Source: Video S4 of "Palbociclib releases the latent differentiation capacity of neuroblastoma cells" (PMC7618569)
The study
The authors treat human neuroblastoma cell lines with palbociclib (PB), which blocks the cell-cycle kinases CDK4/6, alone or with all-trans retinoic acid (RA), a drug already used in neuroblastoma maintenance therapy, and examine proliferation, cell state, gene expression and chromatin.

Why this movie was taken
To follow the same cultures continuously under each drug and under both together. The cells are SK-N-BE(2)C, an adrenergic-type, MYCN-amplified, TP53-mutant line, grown in flat culture in 24-well plates. Four labelled panels: DMSO (vehicle control, top left), PB (top right), RA (bottom left), PB+RA (bottom right). Doses used in the study are 1 µM PB and 10 µM RA. Images are label-free greyscale from an Incucyte live-cell system, with no fluorescent marker. The methods give one image every 6 h over 5 days of treatment, stabilised afterwards. A clock is printed at the lower right of each panel (0d 0h 0m at the start, 4d 18h 0m in the last usable frame) and a scale bar in µm at the lower left.

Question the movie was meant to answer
How do the shape, number, arrangement and survival of the cells compare over time among the four treatments?

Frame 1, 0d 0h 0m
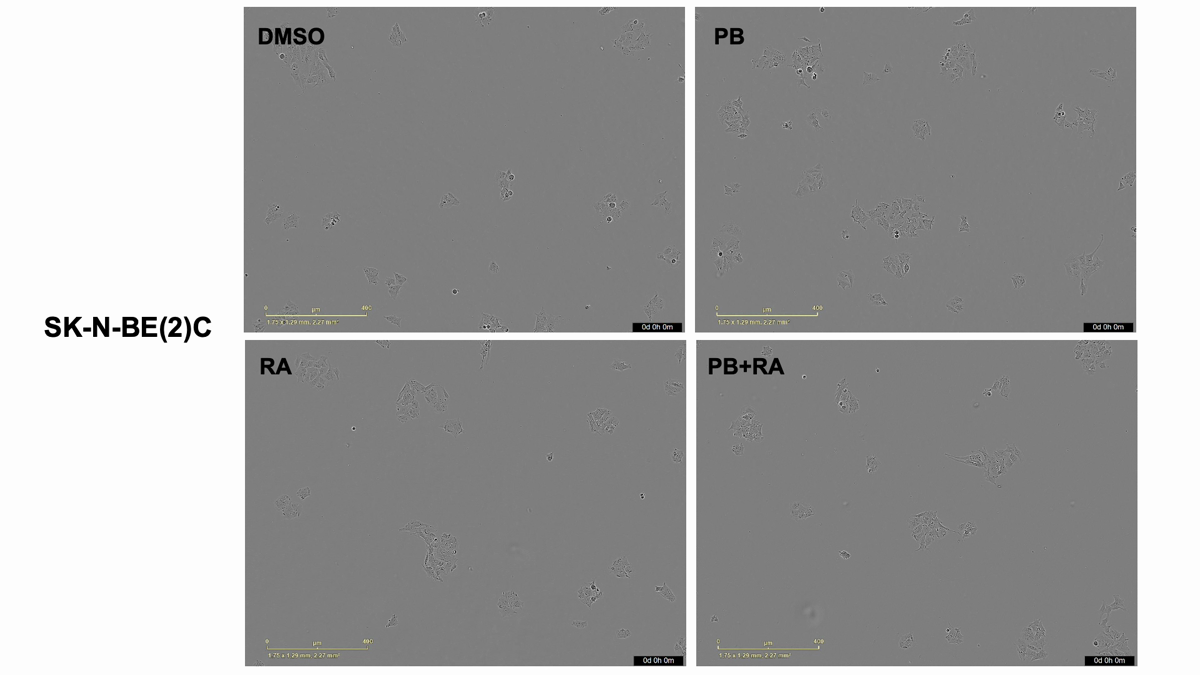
SK-N-BE(2)C cells are sympathetic-lineage tumour cells held in an immature, cycling state. From other work, amplified MYCN drives them toward S phase, where cyclin D–CDK4/6 phosphorylates RB and frees E2F; mutant p53 leaves them with weak damage checkpoints. Palbociclib should hold RB active and stop cells in G1 (RB is hypo-phosphorylated in this line after 24 h of palbociclib; PMC12553970), while retinoic acid, acting through nuclear RAR/RXR receptors, should shift transcription toward neuronal differentiation and lower MYCN. The experiment asks whether closing the cycle, pushing differentiation, or both together changes how these cells multiply, extend processes and survive.

At time zero the four cultures are in much the same state, too early for any drug effect. The cells have attached and spread as flat, polygonal or short-spiked bodies, gathered in small islands of a few to a few dozen, probably through local division and adhesion between neighbours, with most of the substrate empty. Long processes are rare, but one PB island already carries a thin one nearly 100 µm long, so the untreated line can make them. A few round, refractile cells sit on or beside the islands; without a marker they could be mitotic, loosely attached or dying. The PB cells cover about 11% of their field against about 8% in the other three, so growth must be judged against each panel's own start. That open space leaves room for unrestrained proliferation to show.

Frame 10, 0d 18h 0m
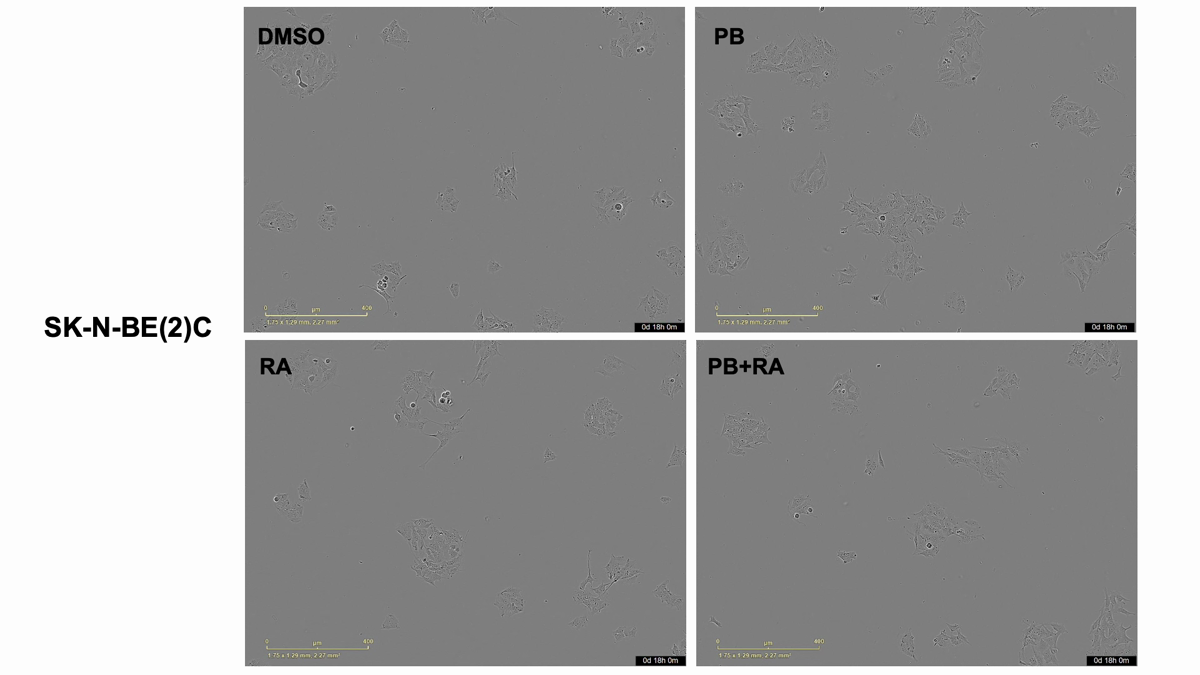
All four cultures are still enlarging their islands, each by roughly half since time zero, so the drugs have not yet separated them. Cells spread further over free substrate, and island edges loosen as cells crawl outward. Round, refractile cells, some in pairs, come and go within islands: in RA, pairs seen at 6 h and 12 h are replaced by flat cells by the next image. That fits cells rounding for mitosis and re-spreading as daughters, although 6 h sampling misses most divisions and cannot exclude death or detachment.

Single round cells persist in PB and PB+RA. If mitotic, they had probably passed the CDK4/6-dependent G1 decision before treatment; palbociclib would not stop them until the next G1.

In RA, a few cells leave an island, elongate and send out long processes, and two neighbouring islands come into contact. The PB process present at time zero doubles to about 180 µm within 6 h and touches a neighbouring island by 12 h, and a DMSO cell also extends a thin process. Outgrowth in every condition this early looks like motility more than drug-driven differentiation, which needs sustained transcriptional change.

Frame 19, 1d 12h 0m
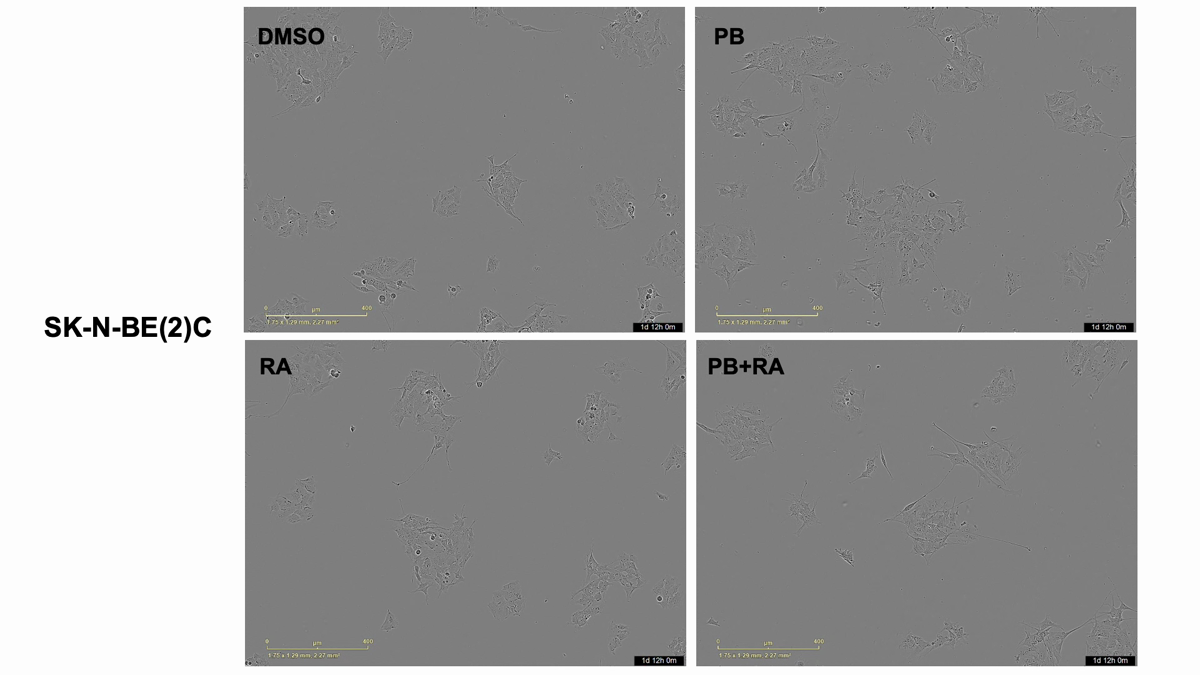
The cultures are beginning to separate by cell-cycle activity rather than by area, with DMSO and RA still cycling and both palbociclib cultures quieter. In a lower DMSO island, a cluster of round cells at 18 h gives way to a larger, flat island by 1d 6h, then several cells round up again by 1d 12h. This fits successive divisions among related cells, though some round cells may be dying. RA islands also keep producing round cells, so retinoic acid has not yet visibly stopped division.

PB and PB+RA retain few round cells now, consistent with cells finishing the cycle they were in and then being held in G1 by active RB. Yet their islands have about doubled in area since time zero, much as in DMSO and RA, probably because cells flatten, grow and crawl apart while the last divisions finish. Loss of cells is not obvious.

Edge cells in both palbociclib cultures now send out several thin processes: one from the central PB+RA island reaches about 200 µm, and two lower-right PB+RA islands join through another. One long RA process persists while another retracts, and a bipolar DMSO cell also stretches to about 200 µm, so length alone does not yet show drug-induced neurite formation.

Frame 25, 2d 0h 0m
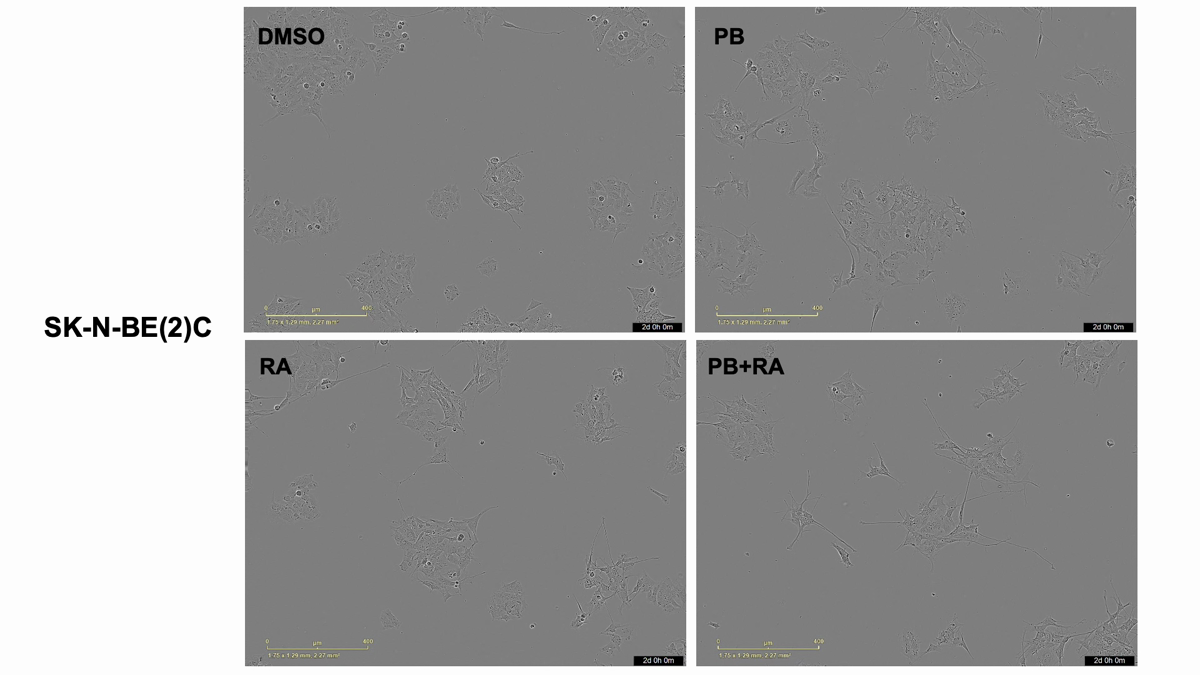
Palbociclib-treated cells are now putting out longer processes, most clearly where retinoic acid is added. In PB+RA, the central island's leading extension has lengthened from about 200 to 350 µm in 12 h, other thin extensions cross bare substrate, and an elongated cell lies between the island and the one above. A small neighbouring group contracts into a few cells with long processes, one reaching toward a spindle-shaped group. Few cells round up and the islands enlarge only slightly. Two days is long enough for RAR-driven transcription to remodel the cytoskeleton, and G1 arrest probably favours that response, but without a neuronal marker these could still be migratory or trailing processes.

PB cells alone also elongate and span gaps between islands with thin processes while their covered area barely changes, so CDK4/6 inhibition does not need retinoic acid to start outgrowth. Several PB cells round up at 1d 18h, so the G1 block is probably incomplete, or a few cells are detaching.

RA alone lengthens some processes, yet round cells keep appearing in its islands, so division and outgrowth coexist. In DMSO, the lower cluster of round cells again re-spreads into a larger flat island, supporting division over death.

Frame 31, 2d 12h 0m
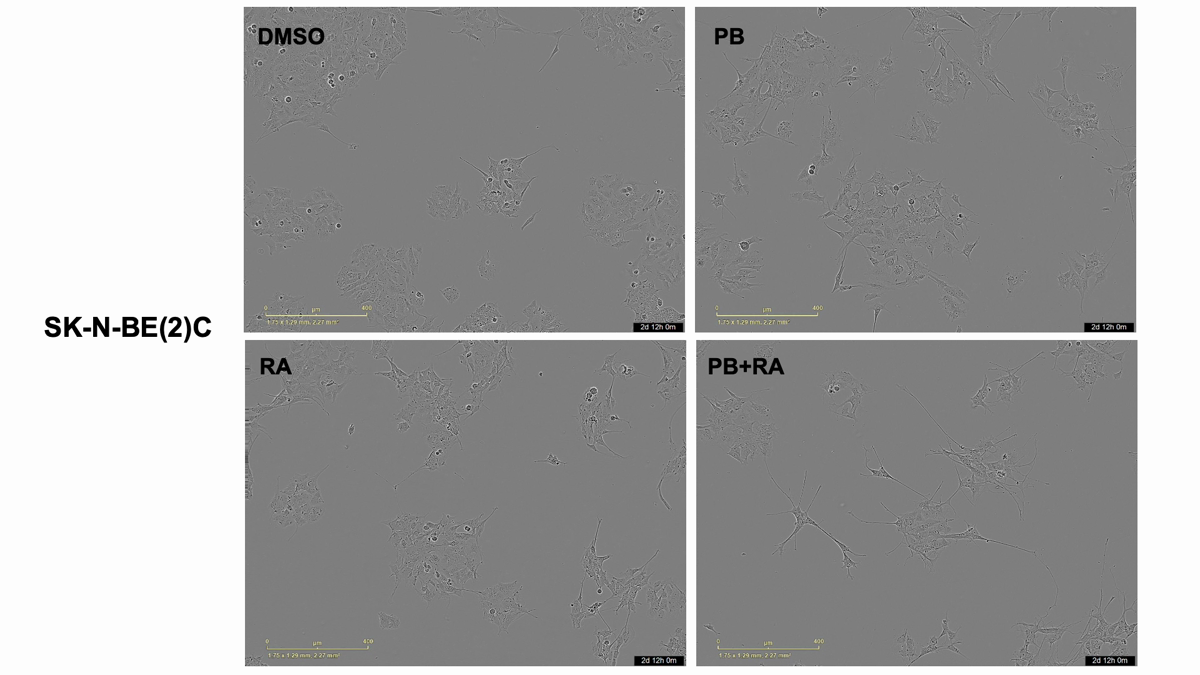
Combined-drug cells are reorganising from compact islands into process-linked groups, while DMSO cells keep multiplying. In PB+RA, the small group's process toward the spindle-shaped group thickens into a continuous bridge by 2d 6h, and another narrow group attaches a long process to the central island. The central island's leading extension has grown to about 550 µm and reaches the lower-right group, having advanced at roughly 15–20 µm per hour, and a thin process from the flat upper-left island meets the bridged group. These processes persist across successive images, which favours stabilised, probably microtubule-supported neurites over brief exploratory protrusions, though contact need not mean synapses. Round cells remain few and cell loss is not obvious.

RA cells now elongate more: one island narrows into curved, tapered cells and another sends out longer processes, yet round cells still appear in several islands, so the cycle is not closed. PB cells grow spindle-shaped and their islands loosen, showing that CDK4/6 inhibition alone changes shape; two conspicuously large round bodies could be overgrown cells attempting mitosis, or dying cells. In DMSO, many cells round up in a lower-edge island at 2d 6h, and about half are flat again by 2d 12h, as division predicts.

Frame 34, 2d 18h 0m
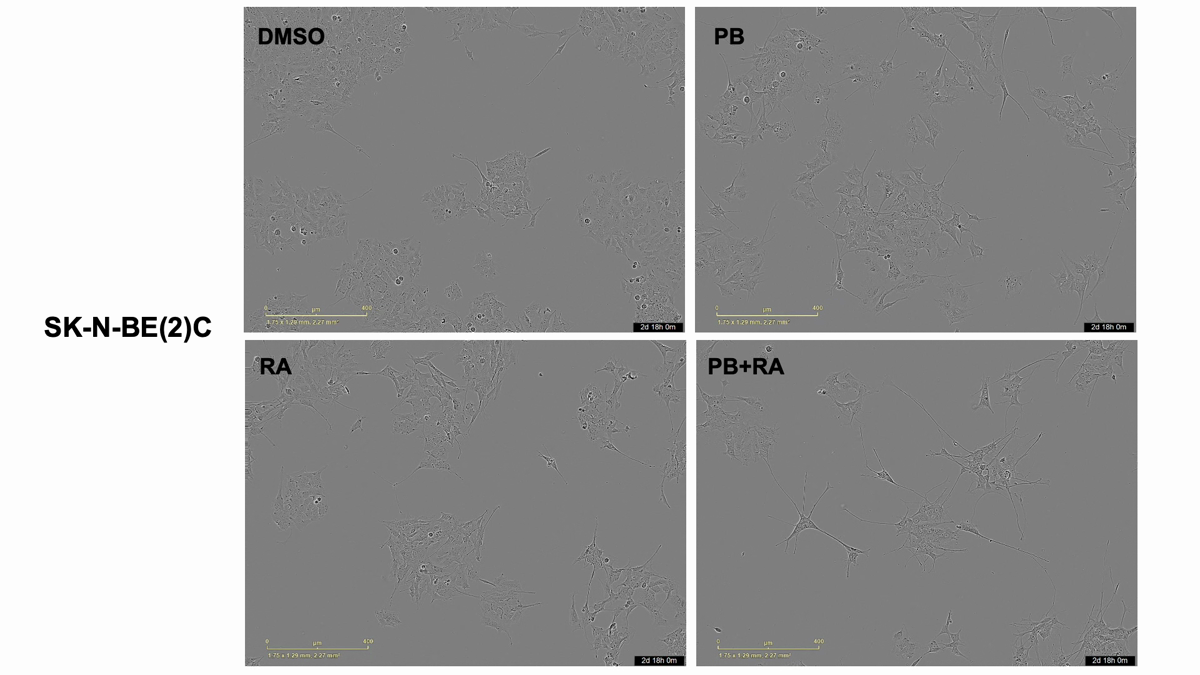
DMSO and RA cells are still cycling, while combined-drug cells keep and extend their links with little rounding. In DMSO, the contracted central island with its many round cells flattens, and its edge cells reach the neighbouring island; new round cells, including a pair, appear elsewhere, as expected of unsynchronised division. RA cells also still form round pairs, yet spindle cells line the edges of the upper islands and tapered processes persist, so retinoid signalling is changing shape without closing the cycle.

In PB, flat cells now occupy the sites of the two large round bodies. This favours rounding and re-spreading, perhaps after division, although detachment remains possible.

In PB+RA, the bridge between the two small groups persists as a taut link, and the upper-right island sends out several longer processes. The narrow group beside the central island keeps its process to that island and gains a second toward the upper-left clump, while the half-millimetre extension to the lower-right group also holds as the cell body at its base moves out along it. Survival of these links over 6 h, one of them now carrying a moving cell, supports stabilised processes that can also guide migration.

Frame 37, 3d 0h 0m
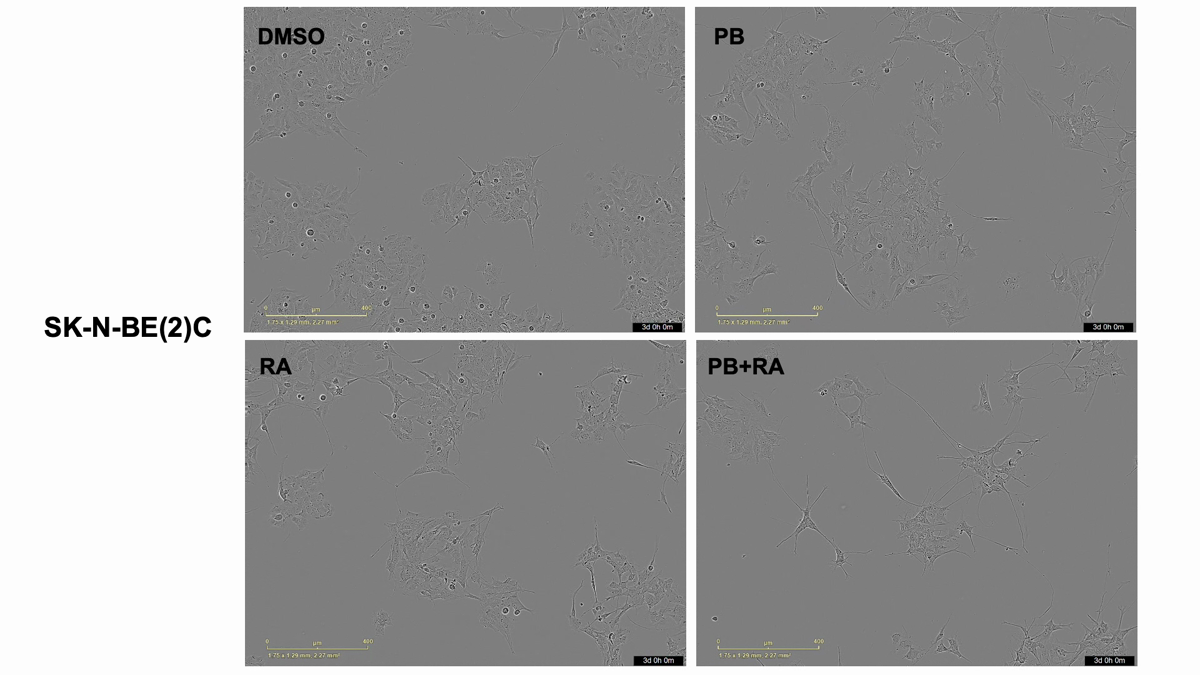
DMSO cells enter another wave of rounding, and with continued spreading this is closing the gaps between islands. Scattered round cells, some in pairs, now stud the upper-left and lower islands, and the lower islands nearly join along the bottom of the field. Earlier re-spreading makes mitosis the likelier reading, though some may be dying.

RA cells combine division with remodelling: round cells persist while tapered cells at the edges of two upper islands meet through a thin chain, probably by crawling and process extension together. PB cells spread into a looser, spindle-edged sheet with only scattered round cells, consistent with a strong but incomplete G1 block.

In PB+RA, the taut bridge between the two small groups still holds, now more than 18 h old, and the thin process from the flat upper-left island stays attached to the star-shaped one. The central island withdraws a long free extension that touched no other cells, while its links to neighbours remain. Processes that find a partner may therefore be favoured over those that do not, although one case cannot show this. The upper-right island keeps radiating processes and few cells round up, so outgrowth continues with little sign of division or widespread death.

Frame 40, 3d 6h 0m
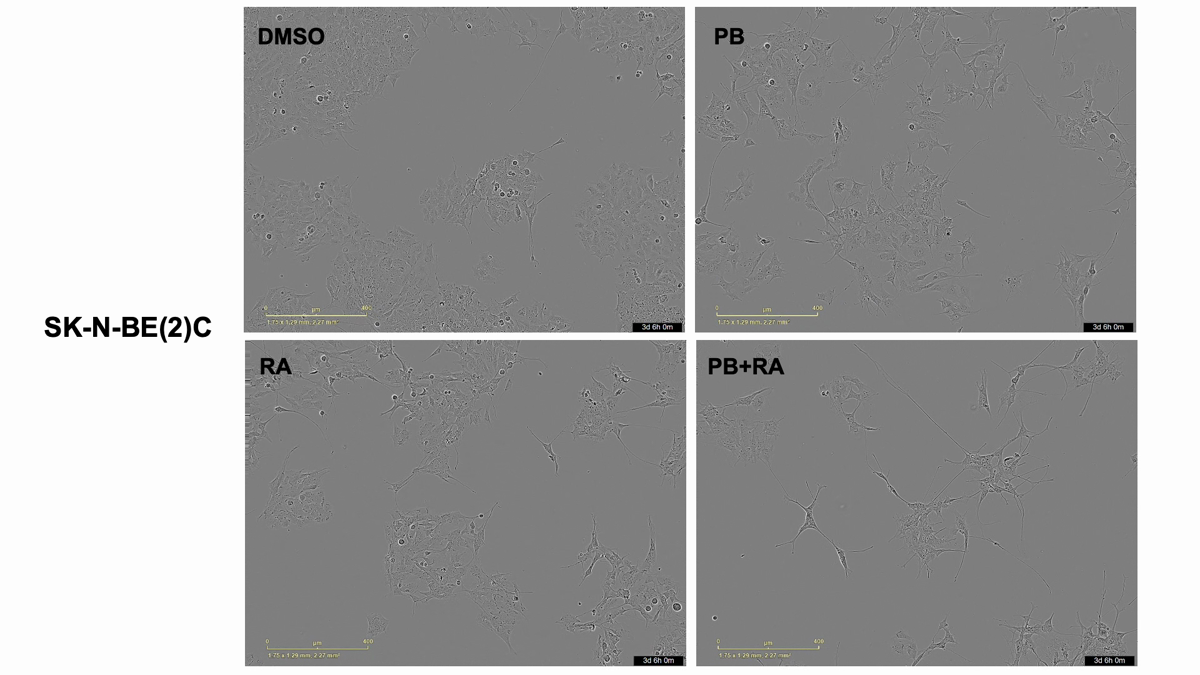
Combined-drug cells are tightening their network rather than adding cells: their covered area has stayed near 21% of the field since 2d 12h. In PB+RA, the bridge between the two small groups persists, and the smaller group is drawn out into a spindle along its axis while the star narrows, as expected if contractile tension pulls along the link. The central island sends a chain of cells to meet its upper-right neighbour, and another group lengthens into a process-linked chain. Few cells round up.

DMSO cells provide the contrast: many round cells in the upper-left and lower islands have given way to flat cells, and the lower islands now merge into one sheet, as division with daughters re-spreading predicts. The central island meanwhile gains a fresh cluster of round cells.

RA cells keep their chain between the upper islands, but large round cells appear at lower right, probably mitotic, though death is possible. PB cells form thin, curved strands between loosening islands, so CDK4/6 inhibition alone also favours elongation.

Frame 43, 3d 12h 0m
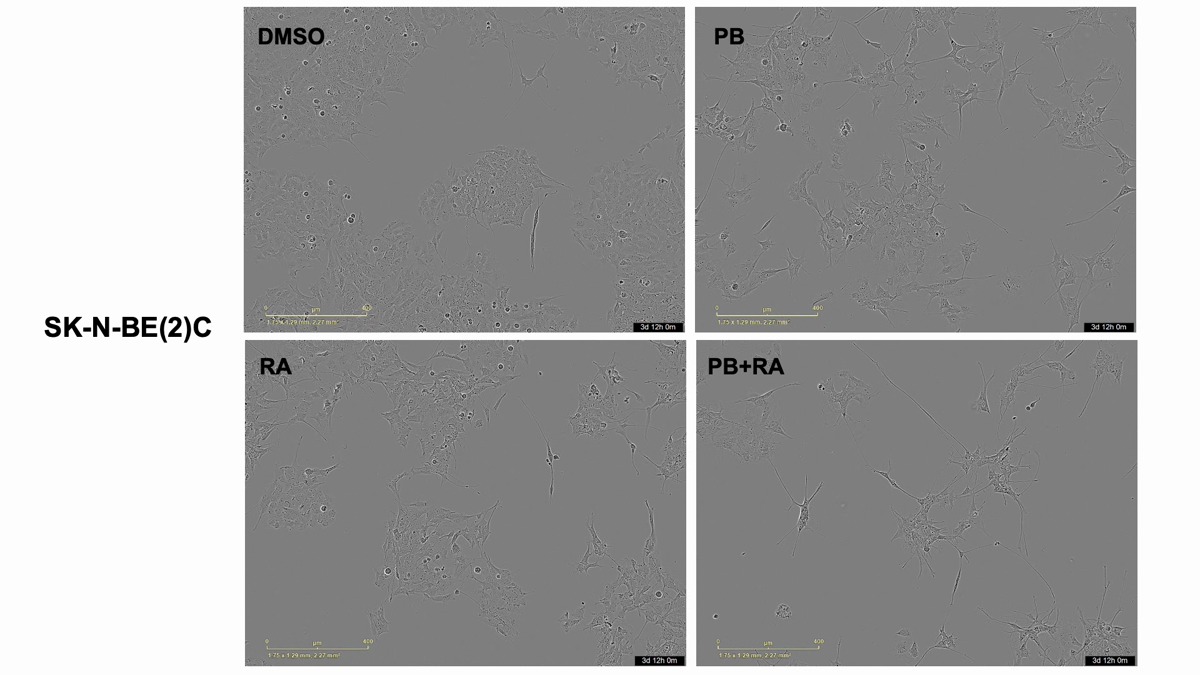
DMSO cells complete another round of division. The central island's cluster of round cells at 3d 6h has given way to a broader, flatter sheet, as expected if daughters re-spread, while new round cells stud the upper-left and lower sheets. A long spindle now lies free beside that island, where a process-bearing edge cell had been. Elongation and detachment therefore occur without any drug, so a spindle shape alone does not prove differentiation.

PB+RA cells keep rearranging with little rounding. The star-shaped group becomes a compact, darker, elongated body just as the bridge and the spindle at its far end disappear; the bridge had held for over a day, so those cells were probably hauled in along it by contractile tension, though detachment is possible. The central island now joins its upper-right neighbour through a chain of cells, and a spindle leaves its lower edge, its far tip almost meeting a process sent up by the group below. Links thus seem to bring groups together as well as connect them.

In RA, most of the large round cells at lower right are gone and one remains, which fits division better than persistent dead cells, while others round up in the central island and a lone spindle lengthens. PB cells round rarely; one elongated group at lower right re-spreads into flat cells, so PB-induced elongation is reversible.

